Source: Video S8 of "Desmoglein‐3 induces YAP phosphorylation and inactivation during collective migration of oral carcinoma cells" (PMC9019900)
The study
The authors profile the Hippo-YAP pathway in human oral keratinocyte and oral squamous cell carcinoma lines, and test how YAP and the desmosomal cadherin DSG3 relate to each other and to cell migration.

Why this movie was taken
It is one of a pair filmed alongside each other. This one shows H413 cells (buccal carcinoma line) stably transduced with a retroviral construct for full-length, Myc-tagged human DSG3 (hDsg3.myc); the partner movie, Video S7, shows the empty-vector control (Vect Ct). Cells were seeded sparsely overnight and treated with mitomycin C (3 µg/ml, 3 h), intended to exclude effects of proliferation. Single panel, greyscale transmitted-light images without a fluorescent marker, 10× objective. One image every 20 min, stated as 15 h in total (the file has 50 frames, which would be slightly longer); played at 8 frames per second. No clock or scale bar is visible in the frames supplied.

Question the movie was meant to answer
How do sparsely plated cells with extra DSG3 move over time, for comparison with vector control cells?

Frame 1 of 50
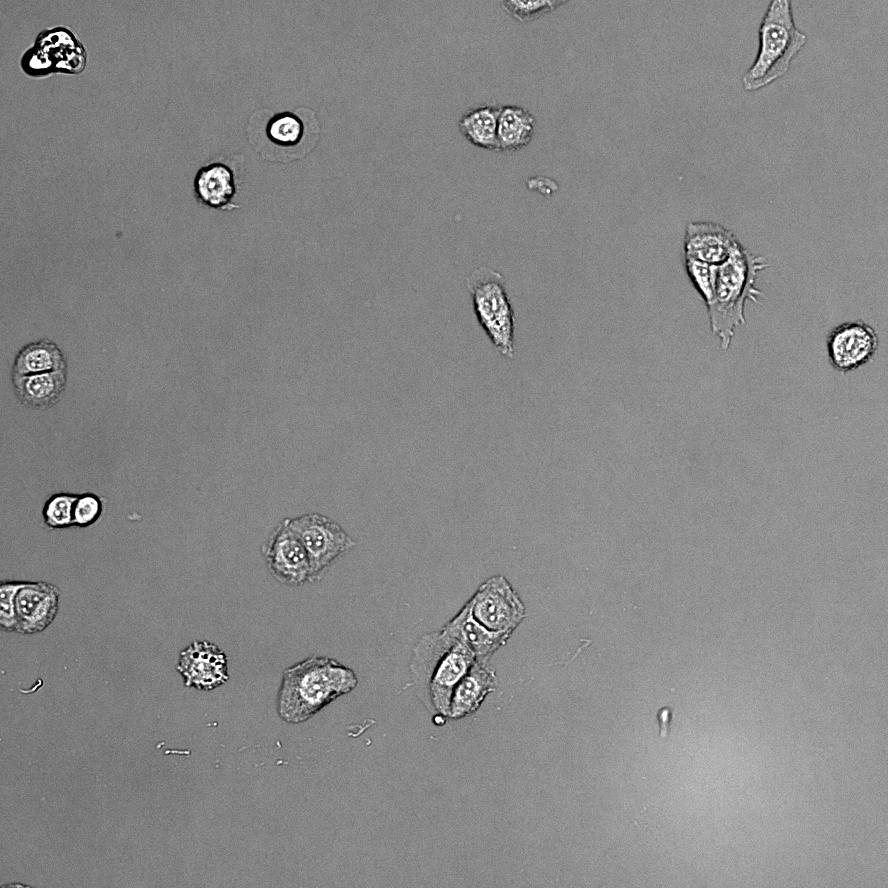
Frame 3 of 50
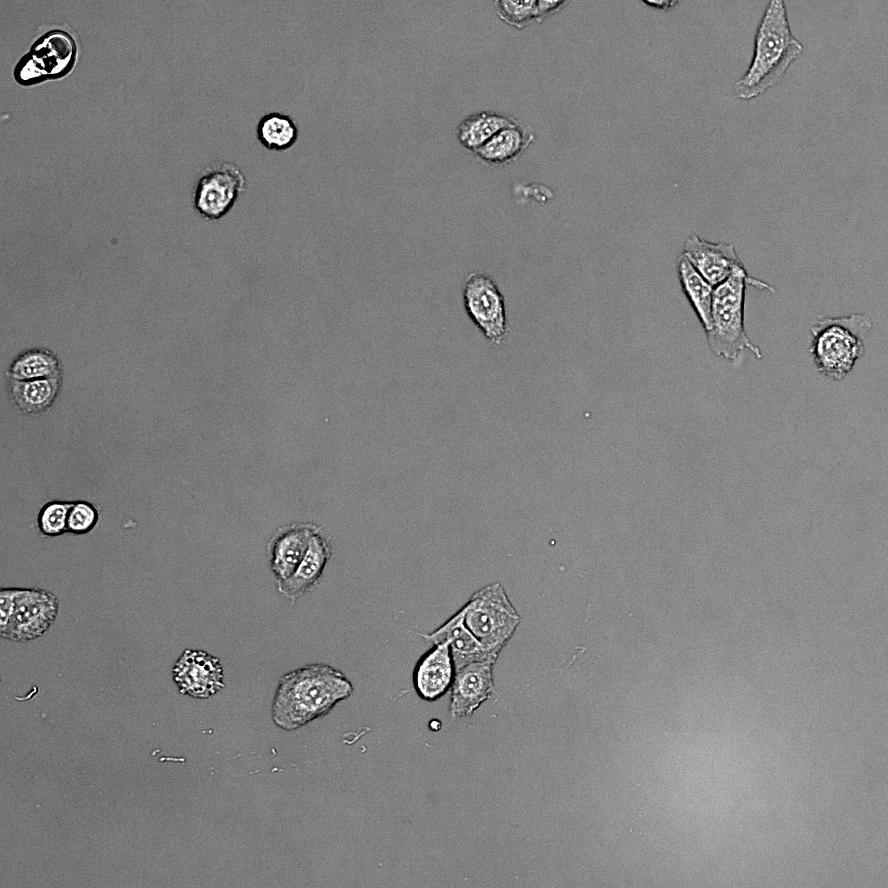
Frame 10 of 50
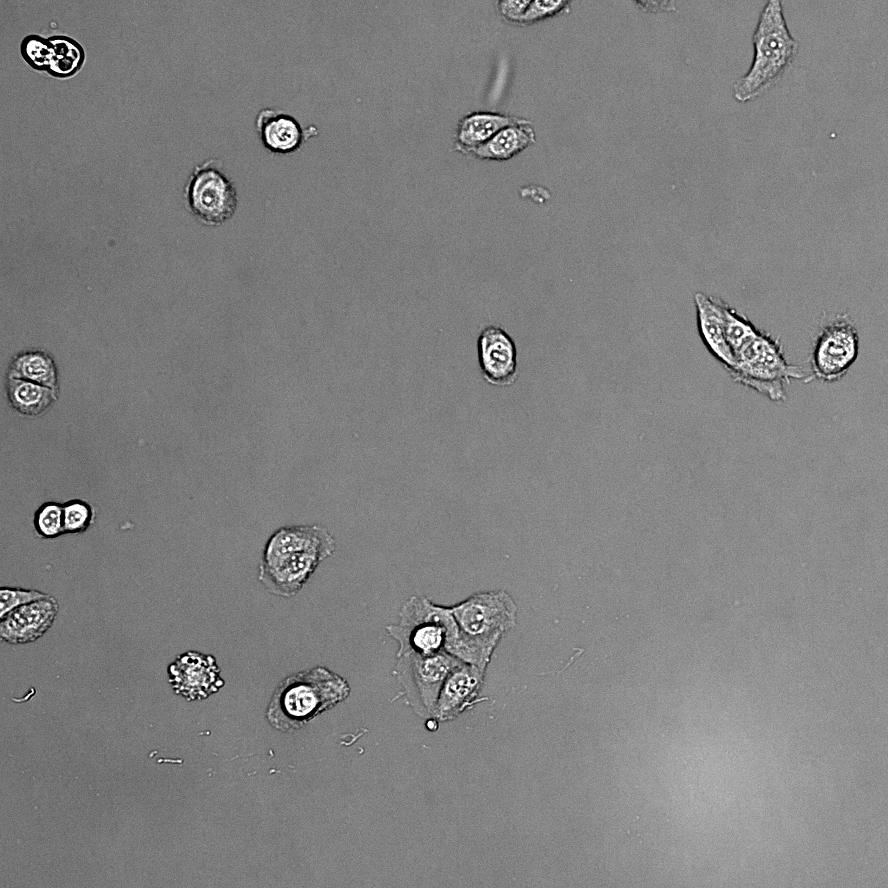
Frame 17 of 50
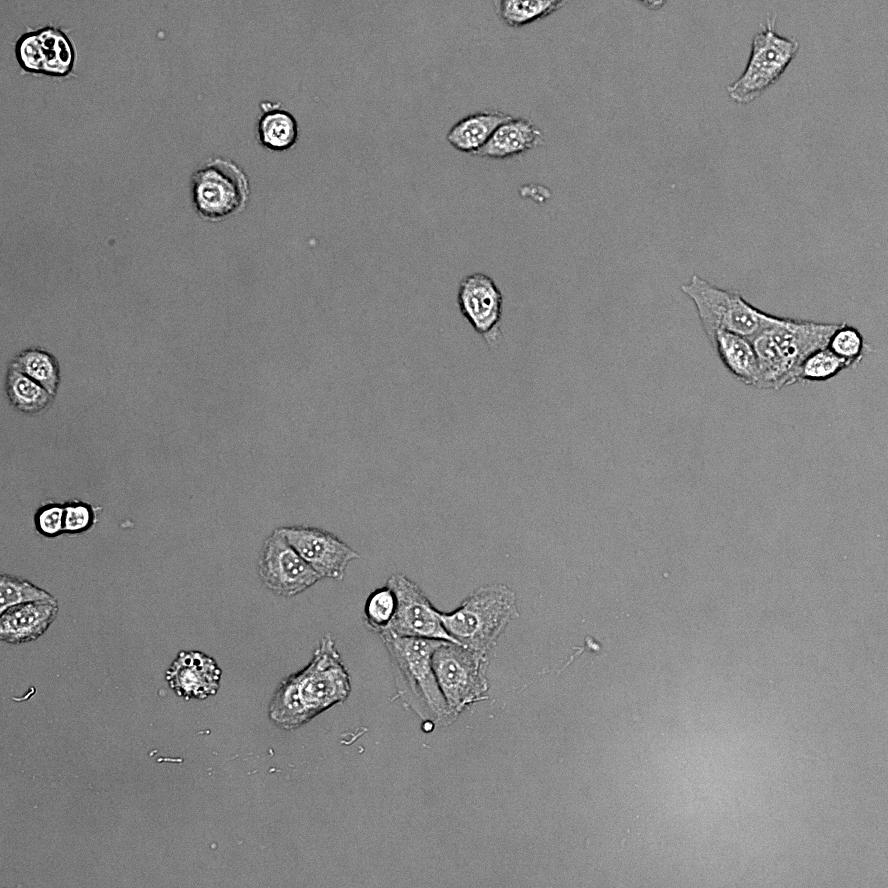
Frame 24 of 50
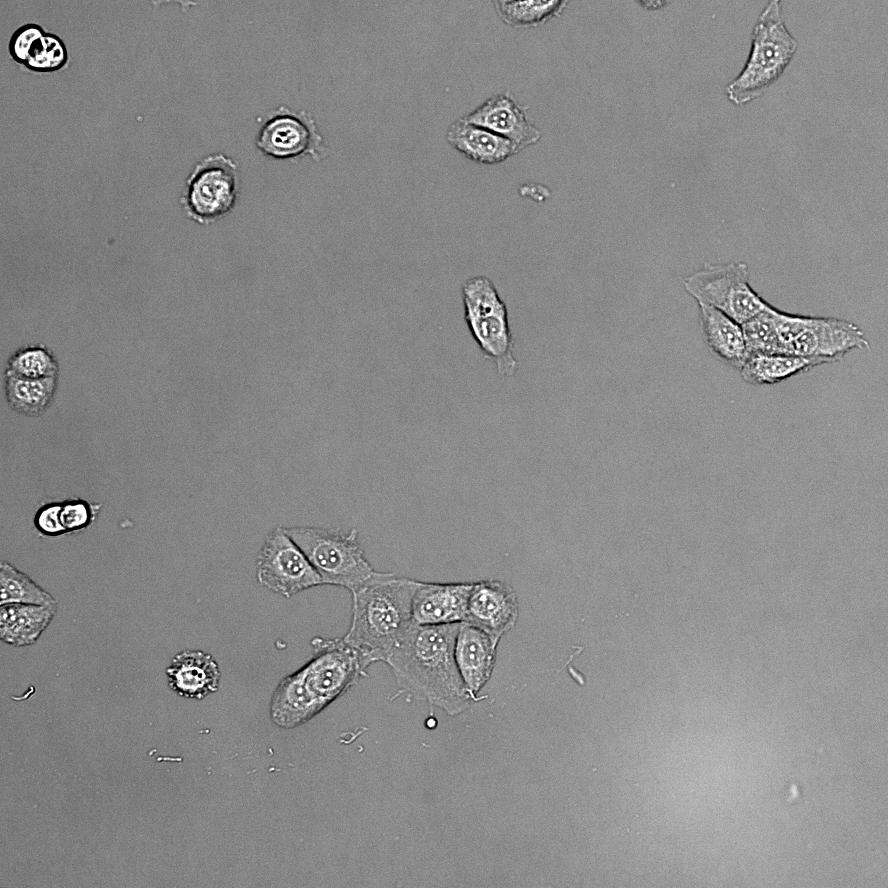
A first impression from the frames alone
An isolated pair rotates persistently clockwise for the whole movie, and slows. Seen: the shared border turns repeatedly clockwise while the pair stays nearly in place and never separates; the notes measure about one and three-quarter turns, from about 75 to about 16 degrees per hour, with late bursts. Inference: opposed traction by two polarised cells across a durable junction would give a torque with little net translation. The background asks about migration, and centroid tracking would score this active pair as almost immobile. The sustained direction and the slowing are unexplained.

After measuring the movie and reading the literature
Joined cancer cell pairs slowly spin in place
Two attached mouth-cancer cells turn about one and two-thirds times clockwise around each other over 16 hours and slow down, but some other pairs, including one of two in the control movie, turn too, and paired skin cells are already reported to do this.

What could not be tested comes first: nothing in these movies measures traction, polarity or junction proteins, and there are too few pairs to compare DSG3 with control. The mechanism is therefore inference.

The named pair does turn. Two cells with a sharp border between them circle clockwise without separating. The border turns 623 degrees with no step above 61 degrees, so half turns were not miscounted. A second border tracker gives 615 and the nuclear axis 601 degrees. Debris keeps its orientation and a neighbouring pair only rocks, so the field is not rotating. Speed falls from roughly 80-90 to 10-15 degrees per hour. The direction is not strictly sustained: the border stalls around frames 30-34 and slips back about 9 degrees, and the late 'burst' is mostly border swing.

It is neither unique nor universal. Of five spread doublets measured, three make a full or nearly full turn: two of three in the DSG3 movie and one of two in the vector control. The second DSG3 pair makes one turn in about four hours and stops as it reaches toward a neighbouring colony. The control pair turns about 310 degrees in about nine hours while wandering. The other two only rock. The siRNA movies were sampled at four frames each and offered no stable doublet.

The natural reading is spontaneous rotation of two motile cells held by a durable junction; the S-shaped border in frames 16-19 fits this. Why it slows is not known. Area grows from about 3000 to 4200 pixels as speed falls, but the correlation vanishes when time trends are removed. A compact pair that does not rotate and a control pair that speeds up again also go against spreading as the cause. The three measured rotators all go clockwise, but a rounded pair tilts the other way, so chirality is weak.

The source text searched, Fig. S7B and Fig. 6 contain no angular measurement. Net displacement hides the motion (19 pixels), but the accumulated nuclear path, 222-245 pixels, does not.

The kind of event is in print. A 2015 title reads 'Rotation is the primary motion of paired human epidermal keratinocytes', known here only from a reference list. The nearest paper opened shows persistent rotation of unconfined T84 colonies in either direction. What is left as new is the cell line. Interest is low.

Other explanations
1. Caused by extra DSG3 (about 5%). Against: 1 of 2 control doublets rotates, and 1 of 3 DSG3 doublets only rocks. For: the longest and fastest cases are in S8. With 3 against 2 pairs, a rate effect cannot be tested.

2. Built-in clockwise chirality (about 5%, lowered). Three of three measured full rotators go clockwise as displayed (two-sided chance 0.25), and an edge-cut S8 pair, by eye, goes about 100 deg clockwise. Against: a rounded S8 pair tilts counter-clockwise, by eye only, over frames 1-50, so it is 4 of 5 with a net sense. Image handedness is unknown, and T84 colonies turn either way equally.

3. Recovery after mitomycin C or late spreading after seeding explains the slowing (about 30% as a contributor). Area grows over the same hours, but the detrended test found nothing. Not separable here.

4. Stage rotation, drift or angle aliasing (under 1%). Excluded by debris orientation, a non-rotating neighbour and steps of 61 deg or less.

5. Aftermath of a division (not estimated). The pair already exists at frame 1, so sisters and chance contact cannot be told apart. The control rotator formed around frames 17-18 when a separate rounded cell joined another, so a recent division is not required in that one case.

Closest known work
Nearest opened: PMC9943890 (passages). Freely expanding T84 colonies rotate persistently in one direction without confinement, clockwise and anticlockwise equally often; in its model angular velocity falls with colony area and very small colonies do not rotate. Same: persistent unconfined rotation. Differs: larger colonies, no DSG3; the absence of rotation in very small model colonies is unlike these doublets.

Nearest by title: Tate S et al. 2015, J Dermatol Sci, 'Rotation is the primary motion of paired human epidermal keratinocytes', seen only as reference 35 of PMC6904747. Not found in PMC search, not opened, so its rates and directions are unknown to me. Same: paired human keratinocytes rotate. Differs: normal epidermal cells.

PMC6904747 (opened): keratinocyte colony motion; cites Tate. PMC10392064 (searched inside): EGFR and oral keratinocyte motility; no pair rotation found. PMC2997060 (opening only): DSG3, E-cadherin and Src.

Left as new: only the cell line, an oral carcinoma line with and without added DSG3.

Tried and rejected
Half-turn aliasing and field rotation: rejected. Spreading as the cause of slowing: not supported after detrending, and two pairs do not fit it. DSG3 specificity: not supported, control pair rotates. Automated border fit for the second S8 pair failed at frames 1-3 and 10-12 where cells overlap, and gave only +87 deg net; registration gave 284 deg with all steps clockwise or zero and the nuclear axis 386 deg; by eye one full turn. Border fit for the slow control pair lost the faint border after about frame 30 and drifted to -123 deg; nuclear axis range about -31 to +39 deg. Registration of the control rotator flipped once by 180 deg. Edge-cut pair: automatic fit invalid from mirror padding; eye only. A brief control pair near the top (frames 15-25) could not be fitted, and a late S8 pair (from about frame 29) was seen but not measured; neither is counted. First crops in a check were partly misplaced.

